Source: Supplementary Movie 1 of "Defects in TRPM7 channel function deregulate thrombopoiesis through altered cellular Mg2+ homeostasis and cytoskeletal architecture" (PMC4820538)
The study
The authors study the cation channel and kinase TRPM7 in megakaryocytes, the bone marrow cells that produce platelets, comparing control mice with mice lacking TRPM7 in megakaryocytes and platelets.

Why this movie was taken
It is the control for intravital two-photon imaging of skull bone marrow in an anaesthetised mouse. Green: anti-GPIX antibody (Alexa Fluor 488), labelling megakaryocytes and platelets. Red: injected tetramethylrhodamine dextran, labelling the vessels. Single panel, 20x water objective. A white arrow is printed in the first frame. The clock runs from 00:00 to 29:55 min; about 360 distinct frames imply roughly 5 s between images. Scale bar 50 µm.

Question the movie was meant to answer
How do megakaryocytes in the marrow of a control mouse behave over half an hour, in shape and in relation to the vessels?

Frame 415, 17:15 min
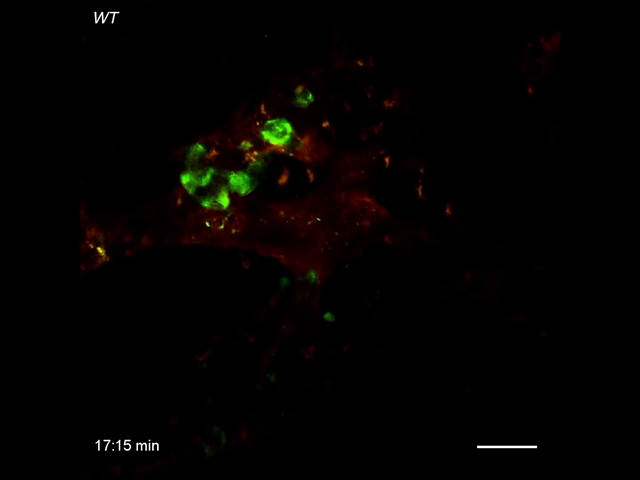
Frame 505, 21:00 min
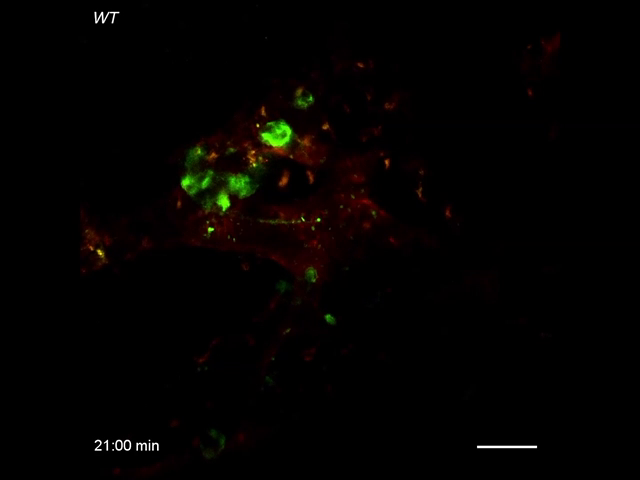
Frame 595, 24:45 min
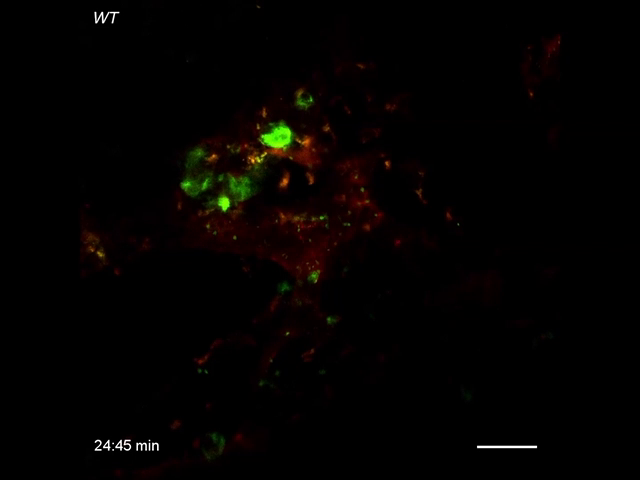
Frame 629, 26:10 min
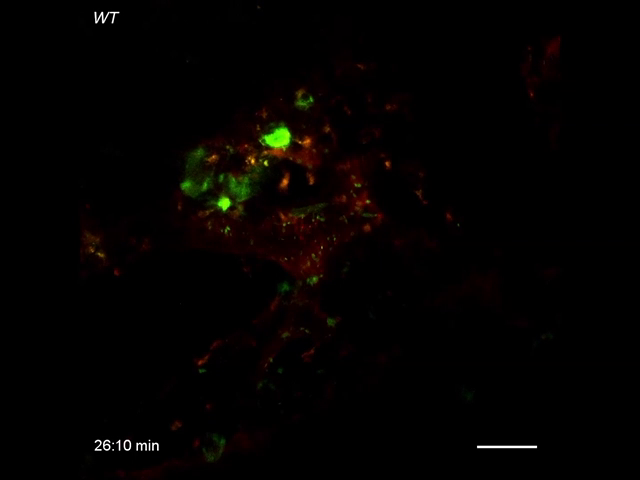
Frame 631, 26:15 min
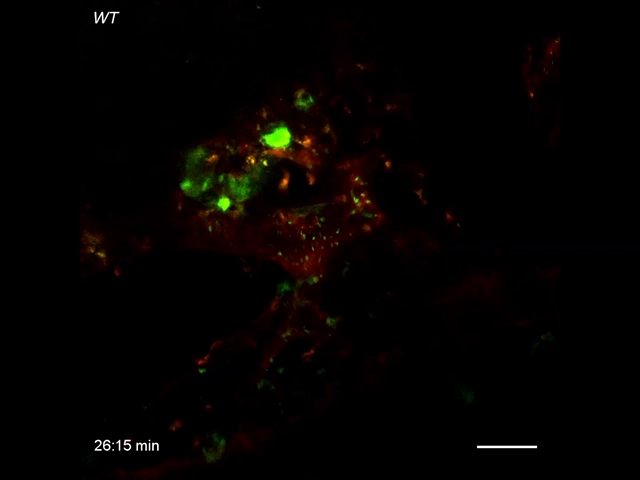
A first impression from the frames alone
A shaft reappears on the old line at a different depth: the same tether, or a second proplatelet from the same exit site. Seen: the first shaft is lost by about 11:30. A thread lies on nearly the same line from 18:50, joins the parent's vessel-facing knob by about 20:20, and is bright at 22:10-23:00. The printed arrow marks only the first episode. The parent and neighbour show that the plane has drifted mostly one way since then. Inference: one shaft would have had to move in depth and persist for more than 20 min. Alternatively the cell reuses one endothelial exit and sends successive or stacked shafts along the same streamline. Repeated use of one exit would be a distinct mode of platelet production.

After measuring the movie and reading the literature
A platelet-making thread fades and returns in place
In one movie of one living mouse's skull marrow, a thread that a platelet-producing cell pushes into a vessel fades and then returns twice on the same line; whether it is one thread moving in and out of the imaged plane, which we think somewhat more likely, or a second thread cannot be settled.

What decides between one thread and two is depth, and this single-section movie cannot give it. Everything below is one cell in one control movie; the two other files are knockouts.

A megakaryocyte pushes a thin proplatelet into the neighbouring sinusoid. In the first two minutes this is true growth: a bulbous tip advances about 29 um at 13.4 um/min with empty lumen ahead, then stops. The paper shows this episode alone, at 03:05 in Fig. 2f.

The first reader's observation is real. The thread fades from 5 min, falls to about 2-3% of its peak contrast at 11-14 min, and is as bright as before at 23-24 min. It lies on the same line and reaches a similar end. The reader missed a middle return at about 14.0-16.7 min. In both returns, 0 of 42 off-line sites match it.

One tether swaying through the section is my best reading, at about 50%. No tip was seen growing between 11:00 and 20:30, although the first tip is plain in the same kind of view. The later thread already lies ahead of its brightest part. The line's position changes gradually by about 6 um.

Several measurements go against this. Four of four landmark groups show a plane that moves one way. The neighbour's outline suggests about 6 um by the later episode, if it is a sphere, so a tissue-fixed thread should not return. The root is back in view at that later plane. The weak trace in the gap exceeds local rows in 17 of 17 half-minute windows, but 2-3 of 42 sites elsewhere match it at 7-14 min, so continuity is not proven. The middle return shows no link to the cell, and its onset is less abrupt in the numbers than by eye. The in-focus part also moves outward in both episodes, as two inclined threads would give, and bright material at 21-22 min ends where the first swelling stopped; sliding focus could do the same.

A second shaft from the same or a nearby exit is about 30%, and another cell's thread or wall material about 20%. Repeated use of one exit is possible, not shown. Brown and colleagues already described anchored protrusions that extend and retract over 20 min, and by electron microscopy traced two extensions, apparently of one cell, to two cells. What is left as new is one return on one line. A z-stack series or photoconversion would settle it.

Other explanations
1. A second shaft, successive or stacked in depth, from the same or a neighbouring exit (about 30%). For: drift of about 6 um one way; root in view again at a later plane; in-focus part moves outward in both episodes, as two inclined threads would give; bright material reaches the first tip's stopping region; real gap at 11-14 min. Against: 0 growing tips seen at 11:00-20:30; thread already ahead of the bright part; gradual change of line position.
2. Same tether carrying a second swelling (inside the 50%). For: brightest point moves about 34 px (fit 16.7 um/min, window chosen afterwards). Against: it jumps at the fixed x=282 spot, and sliding focus gives the same picture as the proximal part dims.
3. Another cell's thread, or labelled material on the wall (about 20%). For: fixed structures at x 282 and 322 strengthen after 24 min and a tilted ribbon appears at 25:05; no link in the middle return; Brown et al. found that two extensions apparently from one parent came from two cells. Against: visible link to the lobed cell at 19-20.5 min.
4. Gain, laser or display steps as the cause: rejected.

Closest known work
PMC6211653 (Brown 2018; opened, passages), the nearest: an intravital movie of two extensions that protrude and retract out of step over 20 min, shown by EM to come from two cells; 52% of intravasating megakaryocytes had more than one protrusion, anchored at the endothelial exit. Same: multiple anchored, dynamic protrusions in mouse marrow sinusoids. Left as new: only the return of a thread on one line after a gap, in one movie. PMC4820538 (source; opened): first episode only. PMC5481742 and PMC8063926: abstract openings only, not opened; they concern crossing of the wall.

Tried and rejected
Display or gain steps as the cause. A return of the plane to its early depth. A growing tip at 11:00-20:30 (none seen). A claim that the thread is continuously visible: withdrawn, because a wider null matches the trace at 7-14 min in 2-3 of 42 sites. A claim that the middle return appears in a single clean step: weakened by frame-by-frame contrast. Neighbour radius as a depth gauge is rough: label fills its centre and gain steps shift it. Automatic first-episode tip tracking along the ridge was erratic and was replaced by an edge fit. First attempt to compare movies failed for memory.

